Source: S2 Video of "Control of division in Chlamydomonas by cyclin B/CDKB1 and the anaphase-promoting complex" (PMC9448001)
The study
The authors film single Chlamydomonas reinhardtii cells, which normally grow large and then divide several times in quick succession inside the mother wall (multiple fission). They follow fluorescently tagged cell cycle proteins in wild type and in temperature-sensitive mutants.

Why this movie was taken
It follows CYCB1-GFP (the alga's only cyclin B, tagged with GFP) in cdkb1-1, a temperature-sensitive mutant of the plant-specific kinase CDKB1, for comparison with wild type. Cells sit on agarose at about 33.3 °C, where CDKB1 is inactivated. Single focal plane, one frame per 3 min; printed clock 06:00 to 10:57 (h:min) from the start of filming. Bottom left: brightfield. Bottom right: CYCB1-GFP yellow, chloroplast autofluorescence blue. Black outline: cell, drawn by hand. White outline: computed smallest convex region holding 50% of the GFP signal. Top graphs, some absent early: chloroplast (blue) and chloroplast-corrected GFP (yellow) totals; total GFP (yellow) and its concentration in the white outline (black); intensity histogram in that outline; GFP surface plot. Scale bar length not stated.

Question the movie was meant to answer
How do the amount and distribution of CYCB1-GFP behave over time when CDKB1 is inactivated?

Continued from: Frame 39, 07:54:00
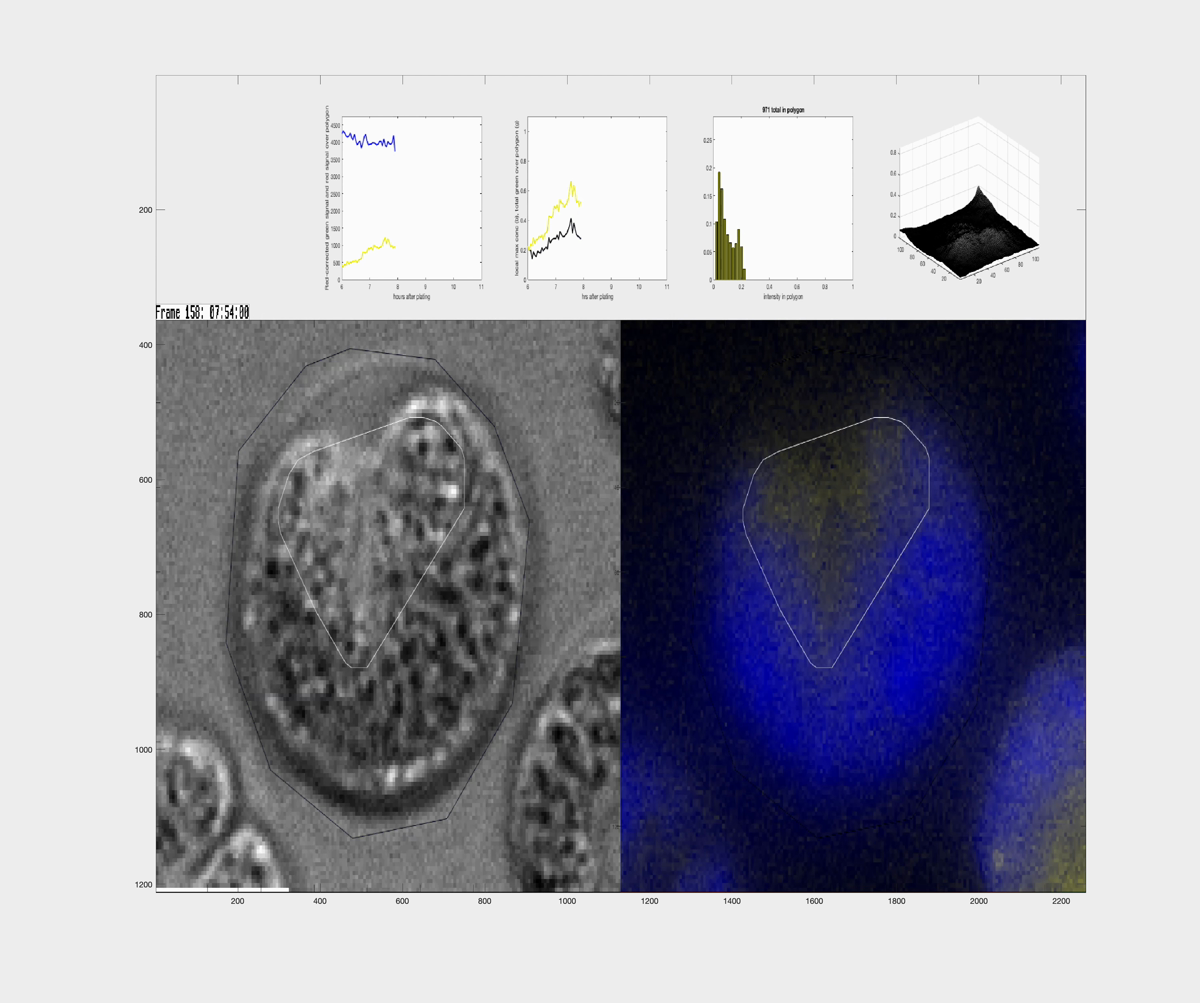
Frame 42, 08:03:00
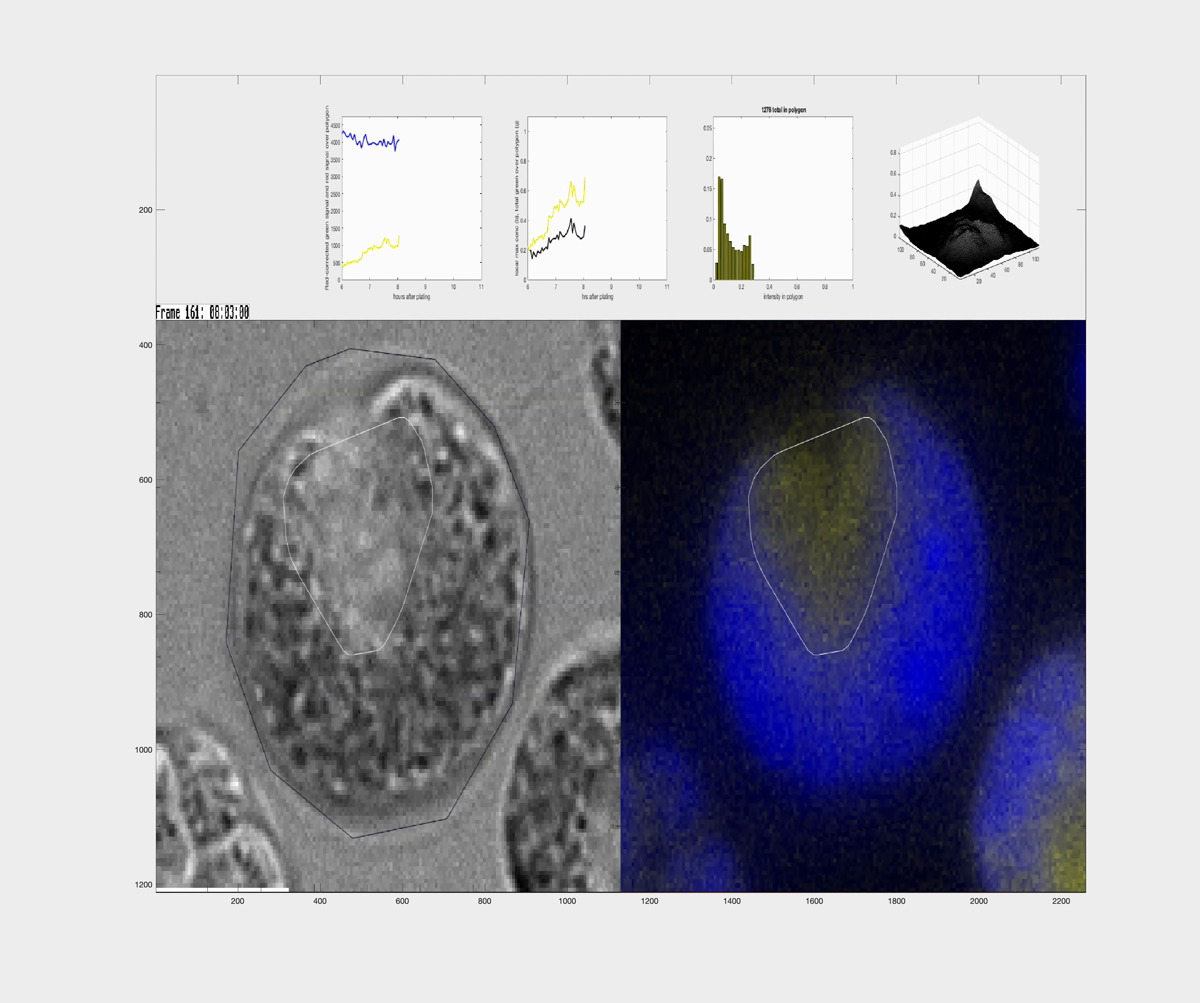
The cell still holds its CYCB1, so the drop before 07:54 was probably mostly lost focus rather than the partial destruction I left open. Total CYCB1-GFP stays near 0.5 until about 08:00, then jumps to roughly 0.68 by 08:03, with concentration rising from about 0.28 to 0.36. Synthesis is unlikely to add so much within 3 min, and the chloroplast edge sharpens too, so much of the jump is probably refocusing. The total now matches or slightly exceeds its earlier peak, as expected if the cell remains blocked before cyclin destruction. CYCB1 fills the chloroplast-free cytoplasm as one broad, diffuse pool, without two separate nuclear pools.

The cell does not carry its furrow further. The notch opens into a step beside one protruding lobe, and the midline seam gives way to a broad, pale zone, while the base stays undivided. This lopsided surface may reflect unproductive cleavage, although a changing focal plane could hide a tilted furrow.

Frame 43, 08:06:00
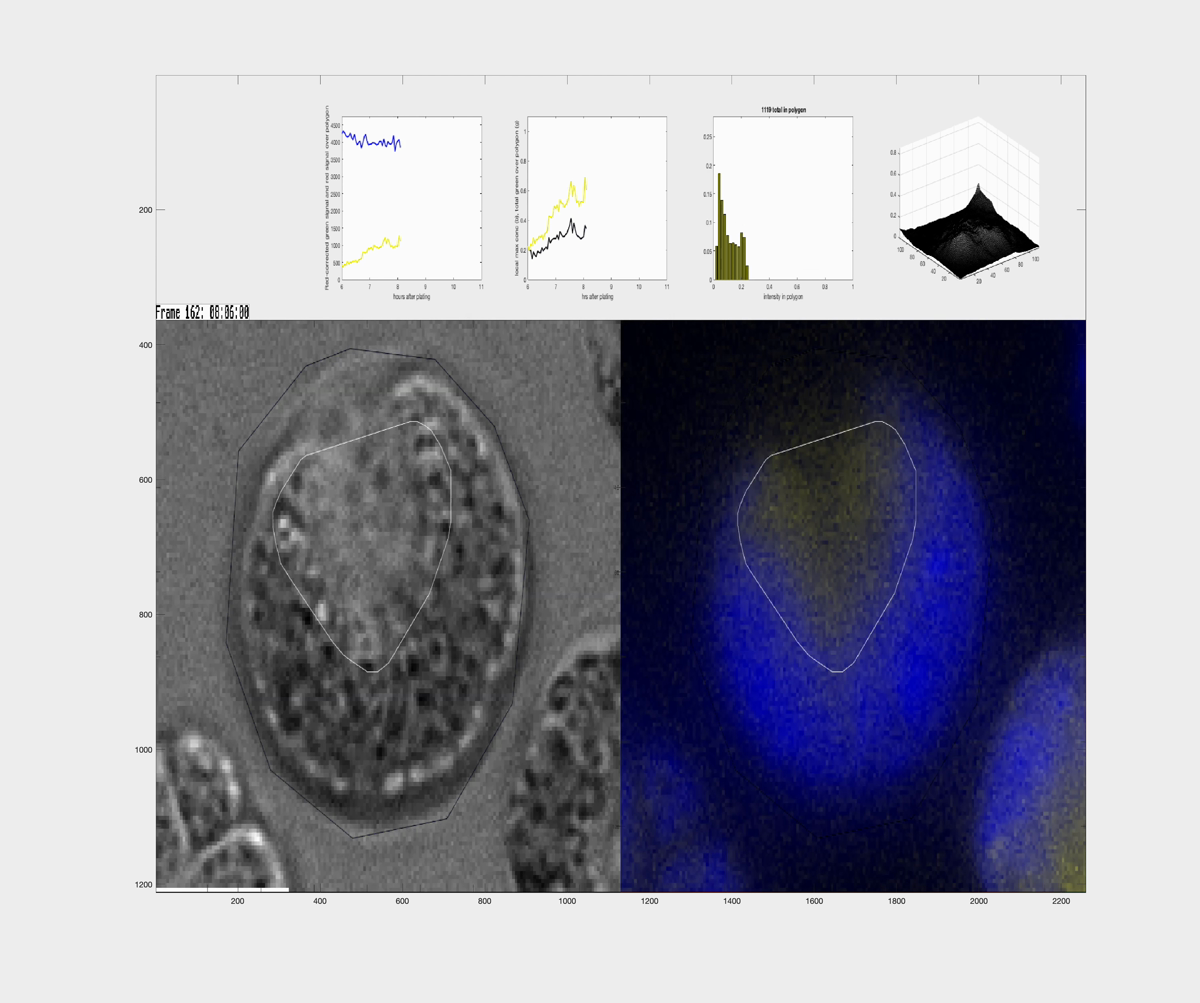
The cell remains undivided and keeps most of its CYCB1, so this interval shows no clear mitotic exit. Total CYCB1-GFP slips from about 0.68 to roughly 0.6, with the brightest values in the 50% region falling from about 0.28 to 0.24. Chloroplast autofluorescence dips in the same 3 min, but by only about 3% against 12% for CYCB1, so uniform blurring cannot account for the whole drop. Brightfield texture shows that the focal plane has moved, and this plane probably passes through less of the cyclin-rich region; a small real loss cannot be excluded.

CYCB1 still fills the chloroplast-free cytoplasm as one diffuse wedge, without two distinct nuclear pools. The 50% region widens as the pool dims, probably through the same change of plane rather than cyclin leaving a nucleus.

The anterior step persists beside the protruding lobe, but no seam crosses the clear cytoplasm and the chloroplast stays continuous around the base. Cleavage therefore makes no visible headway, though a tilted furrow could lie outside this plane.

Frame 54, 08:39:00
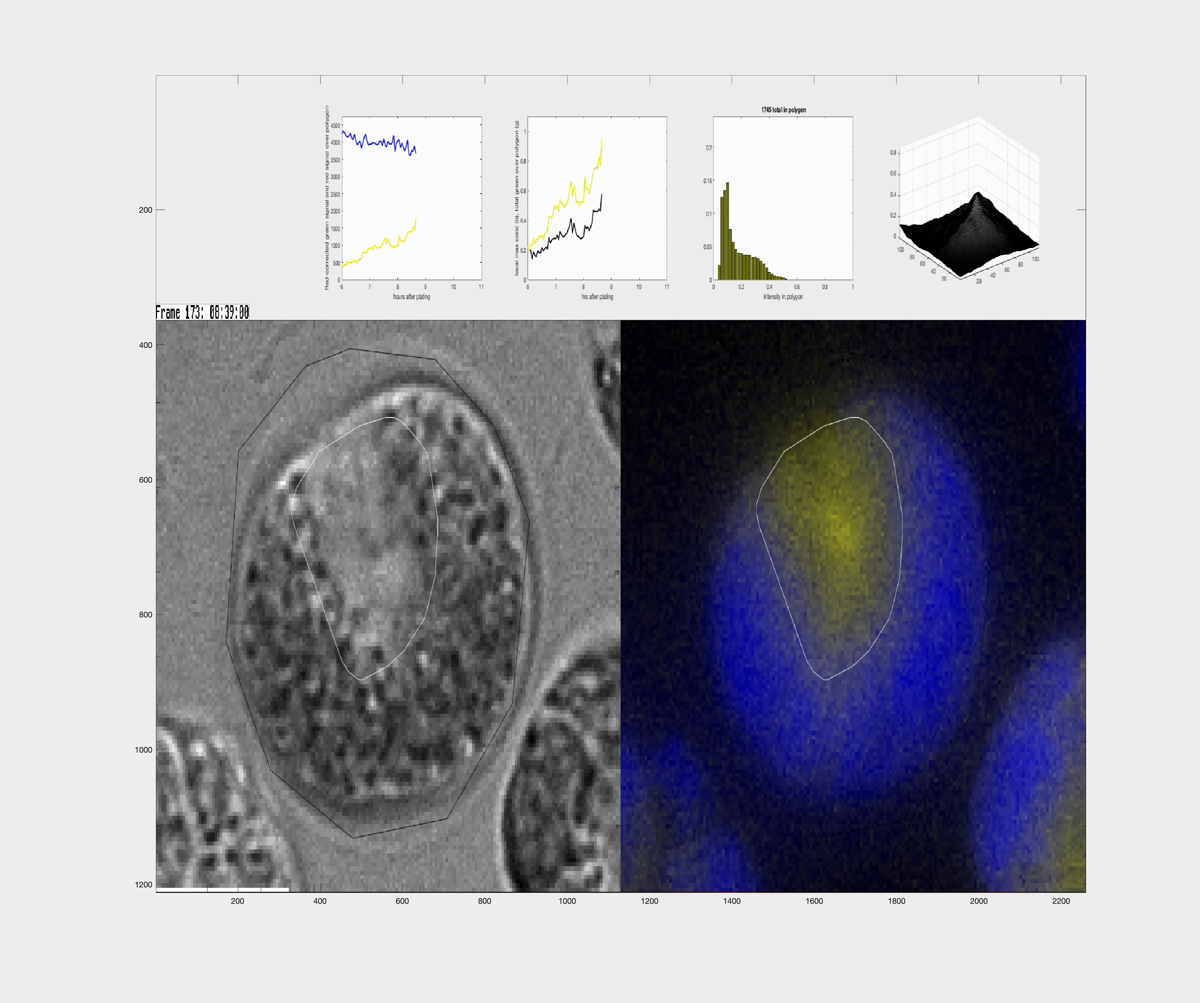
The cell is still accumulating CYCB1 well beyond its earlier peaks, with no sign of the destruction that ends a wild-type mitosis. Total CYCB1-GFP climbs unevenly from about 0.6 to 0.95, and its concentration from about 0.36 to 0.57. Refocusing probably exaggerates the last jump, but chloroplast autofluorescence falls slightly overall, and the pool is brighter at 08:39 than at 08:18, when brightfield texture looked similar. Continued synthesis with little degradation, probably because the anaphase-promoting complex stays inactive toward CYCB1, would fit.

CYCB1 remains a single pool. It is a broad wedge through most of the interval, then a stronger central peak over a pale zone in the clear cytoplasm. One undivided nucleus could hold that peak, but a similar one appeared at 08:18, so focus may govern how compact it looks.

The anterior step deepens and flattens between frames without becoming a cleft, and the base stays undivided, so cleavage still makes no visible progress.

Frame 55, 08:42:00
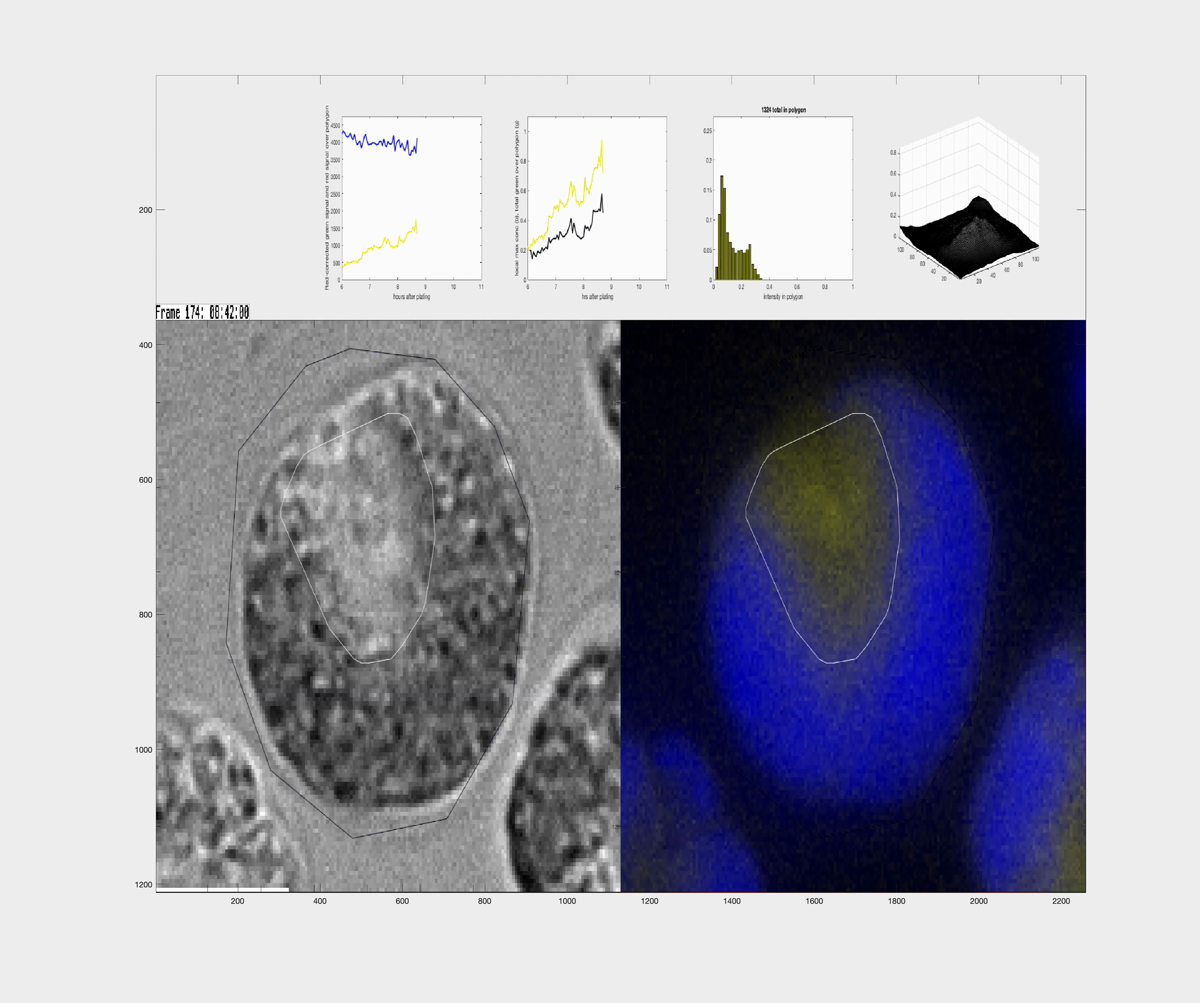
The cell keeps a large CYCB1 pool and stays undivided, so the sudden loss of signal here is not convincing evidence of mitotic exit. Total CYCB1-GFP drops from about 0.95 to 0.73 and its concentration from 0.57 to about 0.46, roughly where they stood before the 08:39 jump. That peak was therefore probably inflated by focus, as I suspected, although the longer rise remains.

Unlike at 08:06, chloroplast autofluorescence rises as CYCB1 falls, so uniform blurring cannot explain the drop. The altered brightfield texture and cell edge suggest that the plane now samples more chloroplast and less of the cyclin-rich region. Partial destruction by the anaphase-promoting complex is possible, but one frame cannot show it.

CYCB1's central peak flattens into one diffuse wedge, without two nuclear pools, so its compactness again seems to follow focus. The anterior step softens into a slope with no cleft, and the chloroplast stays continuous around the base, so cleavage makes no visible progress.

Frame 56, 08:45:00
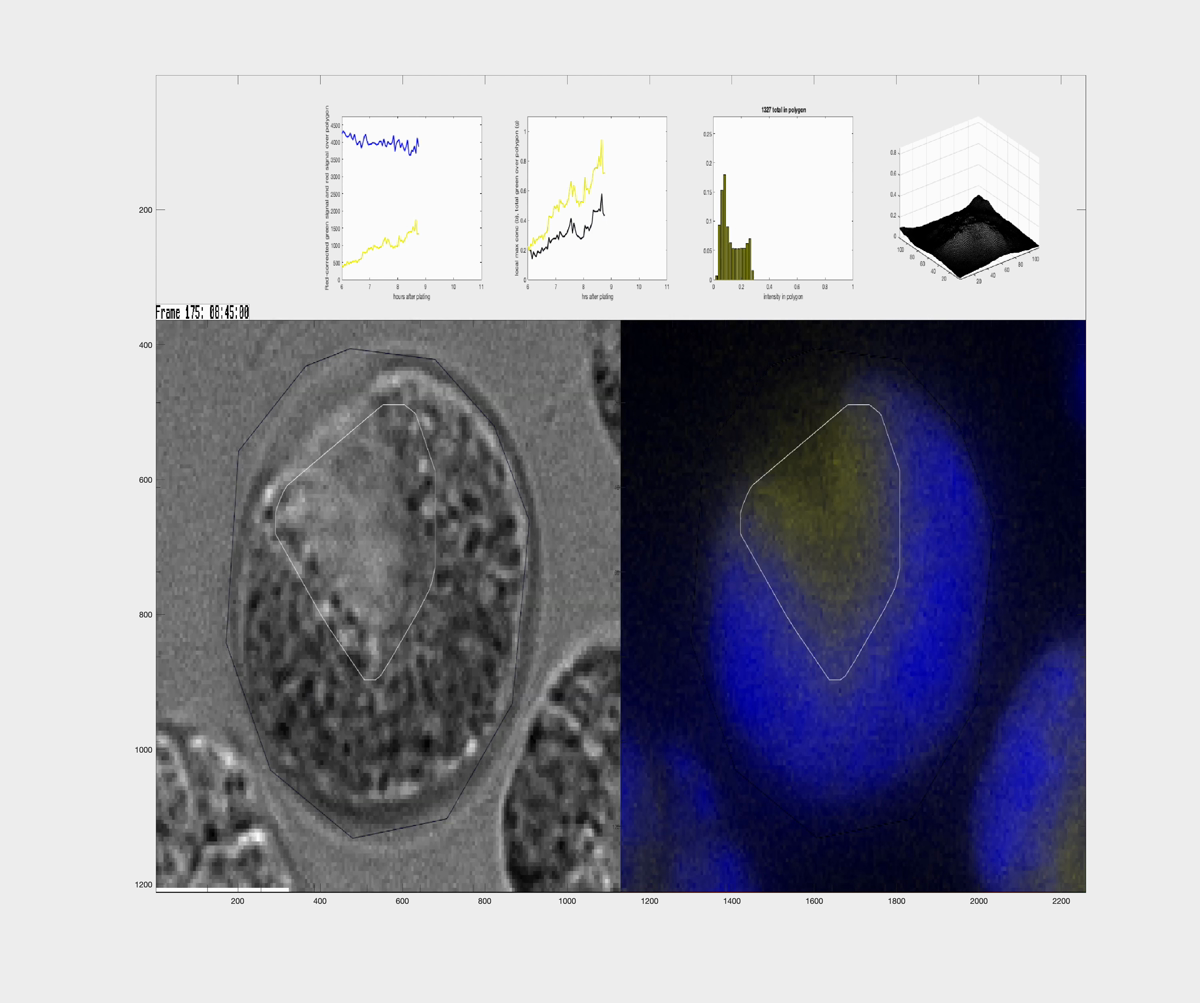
The cell stays undivided and keeps its CYCB1, so the drop at 08:42 has not continued as the rapid destruction expected at mitotic exit. The corrected total is unchanged, 1324 at 08:42 and 1327 at 08:45, and both values lie above the 1119 of 08:06. Concentration eases only slightly, from about 0.46 to 0.43. Ongoing degradation balanced by synthesis cannot be excluded, but the amount is steady over these 3 min.

CYCB1 becomes more even within its single wedge: the brightest values in the 50% region fall from about 0.36 to 0.29 although the total does not change. The cyclin could be spreading out of a nucleus, but the focal plane shifts again, so blurring of a nuclear pool is at least as likely. No two separate pools appear.

The protruding lobe and opposite shoulder now flank a straight, sloping anterior edge, with a pale gap probably lying beneath the mother wall. No cleft enters the cell, and the chloroplast remains continuous around the base.

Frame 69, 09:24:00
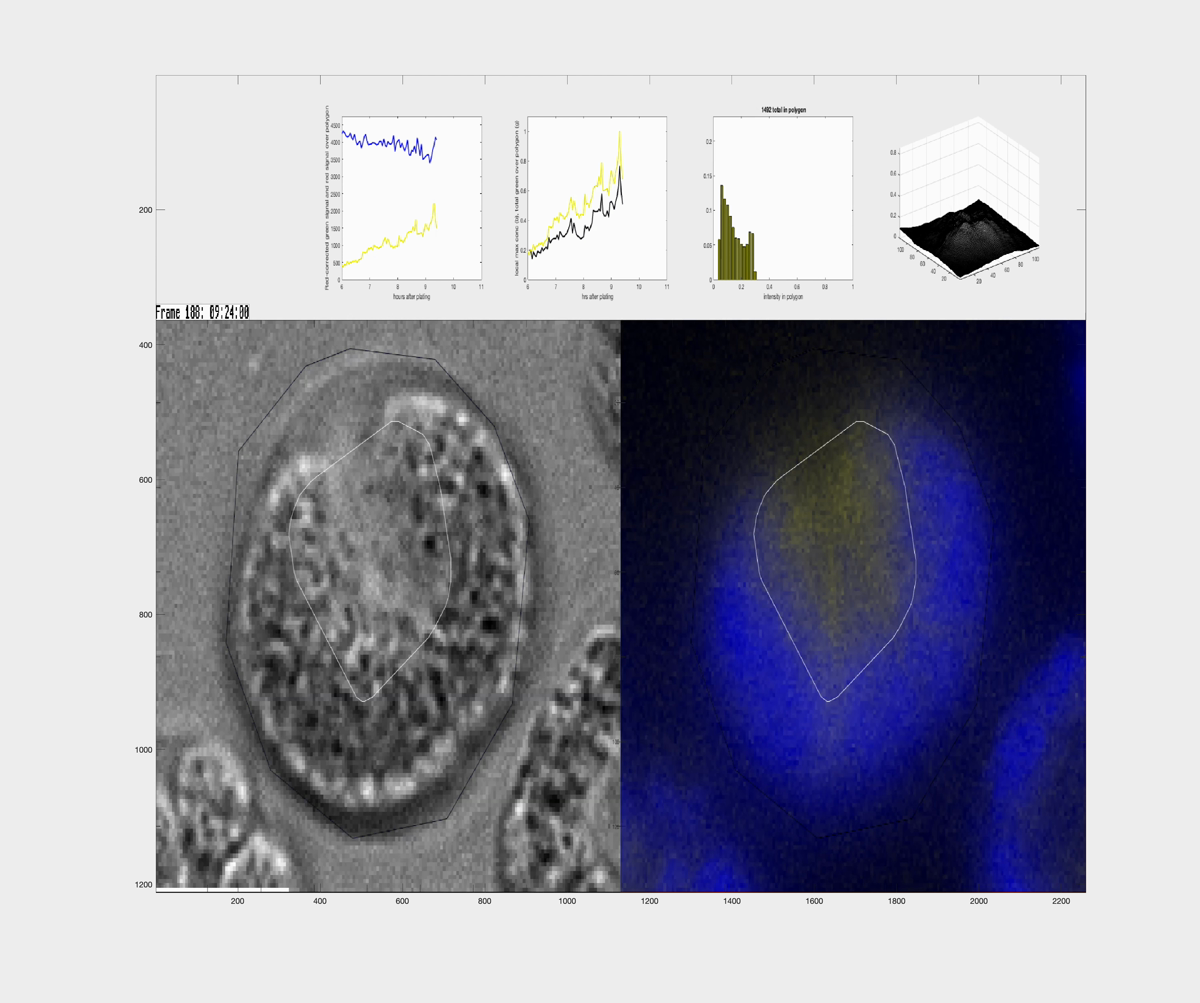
The cell keeps accumulating CYCB1, still without convincing mitotic exit. Corrected CYCB1-GFP climbs unevenly from about 1,330 at 08:45 to 2,200 at 09:18, where the total curve is rescaled to a new maximum of 1.0, then falls to about 1,490 by 09:24, still above its 08:45 level. Concentration follows, from about 0.43 to 0.76 and back to roughly 0.51. During the fall chloroplast autofluorescence rises and brightfield texture changes, so a shift in the sampled plane probably explains much of it. Partial destruction by the anaphase-promoting complex remains possible.

The cell also deepens its anterior notch during this interval. At 08:54 a clear cleft runs down beside the protruding lobe, then closes to a step by 08:57 and a slope by 09:00. From 08:48 to 09:15 CYCB1 often forms two arms on either side of the notch, joined below it, so the infolding shapes the pool without splitting it. At 09:18 CYCB1 also shows a small bright spot beneath the notch; by 09:24 it is a dim, uneven wedge.

At 09:24 a notch again separates two unequal lobes, and the cell body lies well below the mother wall. A faint midline streak extends toward the base; it could mark an incomplete cleavage plane or a cleft in the chloroplast, but the base is not visibly divided.

